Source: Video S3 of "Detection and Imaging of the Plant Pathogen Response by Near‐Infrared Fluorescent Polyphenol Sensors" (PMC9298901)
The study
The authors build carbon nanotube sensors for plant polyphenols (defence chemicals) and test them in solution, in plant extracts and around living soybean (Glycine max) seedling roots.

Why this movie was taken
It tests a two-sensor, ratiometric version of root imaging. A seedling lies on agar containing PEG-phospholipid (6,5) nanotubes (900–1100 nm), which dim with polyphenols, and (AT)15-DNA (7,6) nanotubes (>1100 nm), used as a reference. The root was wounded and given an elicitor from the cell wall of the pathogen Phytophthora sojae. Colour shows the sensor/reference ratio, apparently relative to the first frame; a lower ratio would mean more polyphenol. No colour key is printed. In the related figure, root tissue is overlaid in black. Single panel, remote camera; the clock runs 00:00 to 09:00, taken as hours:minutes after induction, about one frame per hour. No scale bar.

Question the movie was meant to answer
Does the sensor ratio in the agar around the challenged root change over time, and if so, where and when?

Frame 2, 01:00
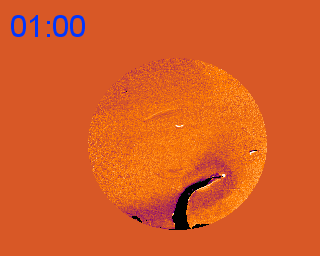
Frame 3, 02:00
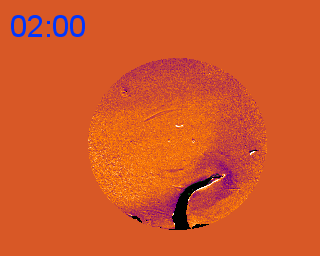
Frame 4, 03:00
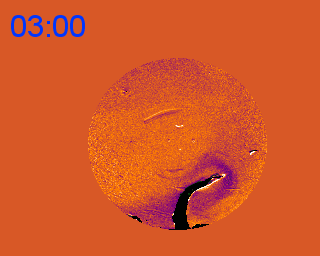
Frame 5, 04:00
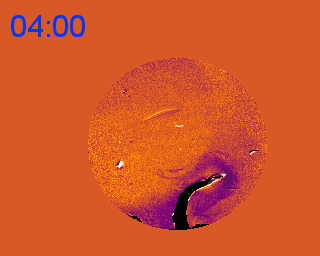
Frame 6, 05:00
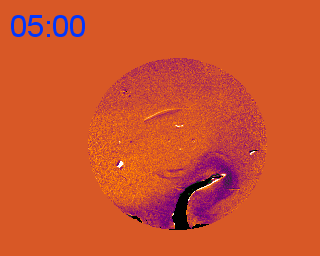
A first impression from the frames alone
The lowest sensor ratio sits at a distance from the root surface, not against it. In the frames, a low band runs roughly parallel to the root. It lies about one and a half root widths from the upper flank and about two root widths away inside the bend, and the agar next to the root keeps a higher ratio. Steady release from a surface should give the lowest ratio at that surface. Possible explanations (inference): wall peroxidases or reactive oxygen at the root consume phenolics; root-derived nitric oxide, peroxide or pH dims the reference near the root and raises the ratio; the two sensors respond over different ranges; or the band marks the edge of applied liquid. The older outer flank is deepest at the root, so root zones may differ in surface chemistry. Slight root movement can blur only the nearest strip.

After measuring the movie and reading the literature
Root sensor signal is lowest millimetres away
Around the single soybean root imaged with two sensors after a pathogen extract, the sensor ratio fell most in a band about 1.5 to 3 mm from parts of the root rather than against it; the cause is untested, and gel or liquid layout and root-edge imaging effects are at least as likely as new root chemistry.

What would settle the cause, separate sensor and reference images, dyed elicitor and a ratiometric water control, is not in the published files. What follows is one plant.

A root leaking a defence compound should leave most of it at its own surface. Here, after wounding and elicitor, the sensor/reference ratio is lowest some way out along parts of the root. With colours decoded and measured against distance, the offset is present from 1 h in two of five sectors. Above the upper flank the minimum sits about 12 pixels (2 mm) out, 7-15 index units below agar at 5-7 pixels in nine of nine frames, standard errors below 2. In the distal bend it lies 14-20 pixels out. At the tip it is distinct from 2 h. At the basal bend it is absent at 1-2 h, then grows to 150 near versus 98 away at 9 h. The outer basal flank is deepest at the root until 4 h. The first three pixels carry opposite-signed rims on the two flanks, the mark of a slight root shift.

Simple release does not give the early band: in five of five simulated cases with raised release, the ratio at 1 h was lowest at the root. A sensor partly saturated before frame 1 can push the minimum outward, but only by 4-9 h. On one of five lines, the distal inner bend, the band ends in an edge about 1.5 pixels wide or less, nearly fixed from 1 to 6 h, too sharp for hours of diffusion. The seedling lies between two gels into which 50 microlitres were delivered, and the presumed control shows brightening beside the root and a faint contour in its bend. I favour gel and liquid layout plus near-root imaging effects, at 0.45. Against this, the upper edge is soft, the boundary-position test did not discriminate, and agar near the marked induction site dims less than at the tip.

Surface chemistry remains possible. Agar 1 mm from the basal root recovered between 4 and 6 h while the band fell, but agar beyond the band recovered too, so this is weak support.

The offset appears weakly on one of two flanks of the single-sensor plant and not in the presumed control. The paper prints this plant at 9 h in Fig. 4j, where the band is visible, without describing or profiling it; for its other plant it reports the largest change close to the root. Nine searches surfaced no equivalent. This is a caution about reading such maps more than a discovery.

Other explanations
1. Earlier exposure plus a saturating sensor, shown as change from frame 1. FOR: more than 12 h in the gel before challenge; the sensor saturates; simulation with 5x release and a saturated sensor moves the minimum outward by 4-9 h, as at the basal inner and outer flanks. Of two steady-release cases, one was nearly flat and one was lowest far out, without a band. AGAINST: no tested case gave the 1 h band; the sharp edge is unexplained. Sensor constants and history were assumed. Probability about 0.22, probably a late contributor.

2. Real near-root chemistry: phenolics oxidised or bound at the root, or the (AT)15 reference dimming there. FOR: the offset reaches 5-9 px, beyond movement. Agar 5-7 px from the basal root rose 144±1.6 to 158±1.6 between 4 and 6 h while the 14-17 px band fell 131 to 126. AGAINST: that rise is not special to the root. Agar outside the band also rose (25-30 px: 149 to 153 and 155 to 161), and Fig. 4k shows a small rise in ratio and dip in reference at about the same time. Channels are not published as images; the reference trace stays at about 1.01-1.03. 100 uM peroxide changed the PEG-PL sensor by about 3%; its effect on the reference in gel was not found. The single-sensor plant is dimmest at or near the root. Probability about 0.18.

3. Light from bright root tissue or filter-image misregistration. FOR: the root is bright in NIR and scratches look embossed. AGAINST: hard to reach 1.5-3 mm, and the outer basal flank is deepest at the root early. Probability about 0.1 alone.

4. Root shift or masking alone: does not account for offsets beyond about 4 px. Probability about 0.05.

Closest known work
Nearest opened: PMC9298901 (the source). Same plant in Fig. 4j, band visible but unremarked; its profile and ROI data come from another plant and show the usual ordering, dimmest at or near the root. PMC7825507 (opened in passages): states that net exudation gives the highest concentration at the root surface and cites amino-acid depletion zones attributed to root uptake; same radial question, but a peatland sedge model of primary metabolites in soil. Seen as abstracts only, not opened: PMC5943611 (optode O2, pH, CO2 gradients around roots) and PMC7689463 (remote multiplexed nanotube imaging of pathogens). Nine searches surfaced no report of an off-root minimum for elicited polyphenols; they match titles and abstracts only. Left as new: measuring and describing the offset in the one ratiometric plant, not a mechanism.

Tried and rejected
Root movement as the whole cause: rejected beyond about 4 px. Half-depth of the outer boundary as a diffusion test: main upper flank stayed near 20-22 px and left flank moved 13 to 17.5, but in other1 the left moved 16.9 to 20.3 and the right 18.9 to 18.3, so it cannot tell a liquid edge from release. Error-function fits at the tip, left flank and basal bend were largely unstable and not used; the distal-bend fit failed by 8-9 h. Masks in a check were wrong and rebuilt in a check. The Fig. 4j colour bar uses another colour map, so calibration rests on the Fig. 4k match. Seven simulated cases: five with raised release were lowest at the root at 1 h, two with steady release gave no such band. Near-root recovery at 4-6 h as evidence for chemistry: downgraded, because agar outside the band rose too.

